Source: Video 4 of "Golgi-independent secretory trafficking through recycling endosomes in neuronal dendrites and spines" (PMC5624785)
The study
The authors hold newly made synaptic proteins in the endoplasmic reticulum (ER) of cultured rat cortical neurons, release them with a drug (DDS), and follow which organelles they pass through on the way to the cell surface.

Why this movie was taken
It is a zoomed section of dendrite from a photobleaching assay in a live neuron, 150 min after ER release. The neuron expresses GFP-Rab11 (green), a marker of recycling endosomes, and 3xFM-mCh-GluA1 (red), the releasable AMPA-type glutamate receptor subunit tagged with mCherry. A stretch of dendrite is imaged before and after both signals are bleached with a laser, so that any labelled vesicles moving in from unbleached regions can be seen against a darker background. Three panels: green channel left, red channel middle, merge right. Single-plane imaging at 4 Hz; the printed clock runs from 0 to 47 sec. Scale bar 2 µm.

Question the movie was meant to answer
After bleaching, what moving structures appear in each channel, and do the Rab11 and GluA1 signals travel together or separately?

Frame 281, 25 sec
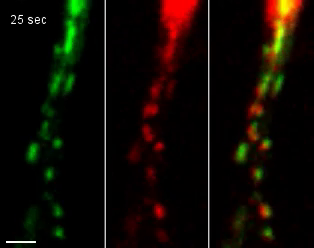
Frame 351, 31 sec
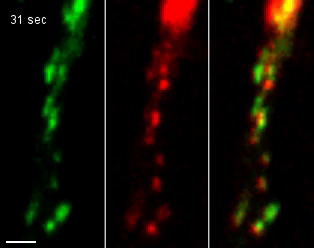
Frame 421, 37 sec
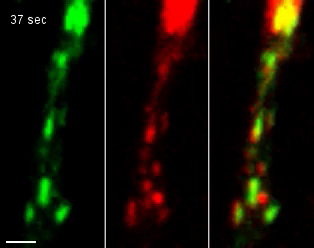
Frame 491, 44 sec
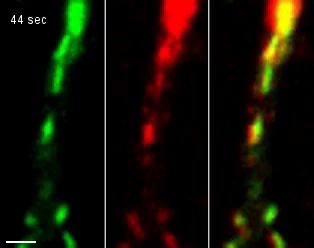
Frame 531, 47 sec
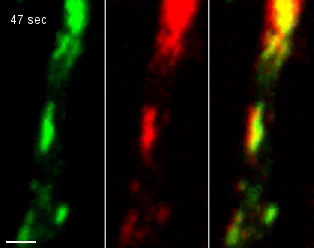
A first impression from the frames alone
Successive GluA1 carriers leave toward the side process while Rab11-rich strands stay on the main-shaft side: possible routing at a branch. Seen: the GluA1-rich, Rab11-poor spot exits at 39-40 sec, and an elongated carrier holding both proteins exits at 43-44 sec. Both leave on the flank where pre-bleach frames show the thin process, and the second bends sharply as it goes. Around 39-42 sec, Rab11-rich strands run down the opposite flank and leave on that side. The two lanes are already apart a few micrometres before the process, most clearly at 39-40 sec. Inference: carriers may take a branch or continue according to which microtubule track they joined upstream, and cargo content might bias that choice. Two branch-side exits are far too few to show cargo bias.

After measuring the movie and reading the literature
Vesicles enter a dendrite's side process, some in lanes
In one stretch of living dendrite, five carriers left into a side process and one came in from it, with widely varying receptor and Rab11 content, and carriers sometimes ran in separate files before the fork; whether the file decides the route is untested.

What is missing comes first: microtubules were not labelled, lane-to-exit statistics could not be made, and the only other usable movie may show the same neuron.

The first reader saw two GluA1 carriers leave toward a thin side process while Rab11-rich strands kept to the main-shaft side. Both exits are real, and the process is visible before bleaching. The whole movie holds six crossings, five outward and one inward. The inward carrier came up the process, paused at its base and continued up the shaft, which supports a true branch.

The contrast in cargo fails. The five outward crossings span red/green ratios from 1.04 to 19.5, and their difference from the shaft end is not significant (p=0.09, or 0.20 after trimming). A bright Rab11 body travelled down the process-side flank and parked at its base, so Rab11-rich material uses both flanks.

The lanes are partly supported. Above the fork, at y=155, two green files about 1.3-1.4 µm apart are present in 4 of 9 sampled images. The more striking separation lower down is largely the parked body, and I no longer count it. In Video 3, parallel files run below one fork, each joining one daughter by eye, and spot positions are two-peaked just below the crotch but blur further down. Two of five outward carriers came from the far-right file; two came from nearer the middle, overlapping carriers that stayed in the shaft, and one was unresolved. Simple geometry therefore remains a serious rival.

Carriers also stop near the fork, though not always. The GluA1-rich spot held at about y=176 before leaving; the inward carrier paused at about y=214; three of five outward carriers passed the parked body's position without a clear stop. Once, a carrier reached the parked body, brightness rose in both colours, and an elongated carrier left with brightness falling back. Pause with overlap and fusion with fission fit equally.

The paper's Figure 6 plots straight-segment kymographs and co-traffic counts, and I found no branch or lane analysis in what I read. Bundled dendritic microtubules that bias transport are known (PMC5746200), as is pausing of GluA1 carriers (PMC10118384). The likely account is ordinary. A wider field with labelled microtubules and many scored carriers would decide it.

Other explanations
1. Geometry: a widening shaft gives carriers room to spread, and those nearest the process enter it (35%). For: three of five exits did not show a far-right origin. Against: files at y=155, above the fork (4 of 9 images), and in Video 3.

2. Cargo-biased routing (about 5%). For: the most GluA1-rich crossing went to the side; trend p=0.09. Against: outward R/G 1.04-19.5 (5 of 5 exits span the range), p=0.20 after trimming.

3. Process belongs to another neurite (about 5%). For: single plane, cut by the frame edge, wider field not identified. Against: smooth bending exits, one inbound carrier, matching outlines.

4. Channel offset of about 4-5 px, seen on shared objects: explains coloured fringes, not files within green alone. The parked body explains the apparent lane at y=200-215.

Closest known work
PMC5746200 (opened by keyword), the nearest: in dendrites, microtubules of like orientation form bundles that locally bias transport. Same: parallel tracks in a dendrite. Differs: motors on extracted cytoskeletons; no live Rab11/GluA1 carriers or fork choice in the passages read. Left as possibly new: files of live carriers next to forks, in two movies that may be one neuron.

PMC10118384 (opened by keyword): released GluA1, bleached dendrite, vesicle tracking, about 23-27% of time paused in controls. Same: assay, cargo, pausing. Differs: no branch analysis found.

PMC11326776 (not opened; abstract): GluA1 vesicles confined near stimulated sites by actin.
PMC6669925 (not opened; abstract): shaft actin patches position lysosomes.
PMC11234195 (not opened; abstract): branch-specific transport at a C. elegans axon branch.

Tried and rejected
Placing Video 4 inside Video 3: many near-equal appearance matches (0.70-0.74) and weak, inconsistent motion matches (0.30-0.32), so the wider field was not identified. Lane-to-exit statistics: not computed, because linking fails at crossings. Cargo bias: not shown. The mean-profile split and the y=200-215 peaks were dropped as lane evidence because of the parked body. Video 3 separation (60-94% of multi-spot frames at least 5 px apart, rows 372-471) has no null and uses 10-row bins on a slanted shaft, so it is descriptive only.

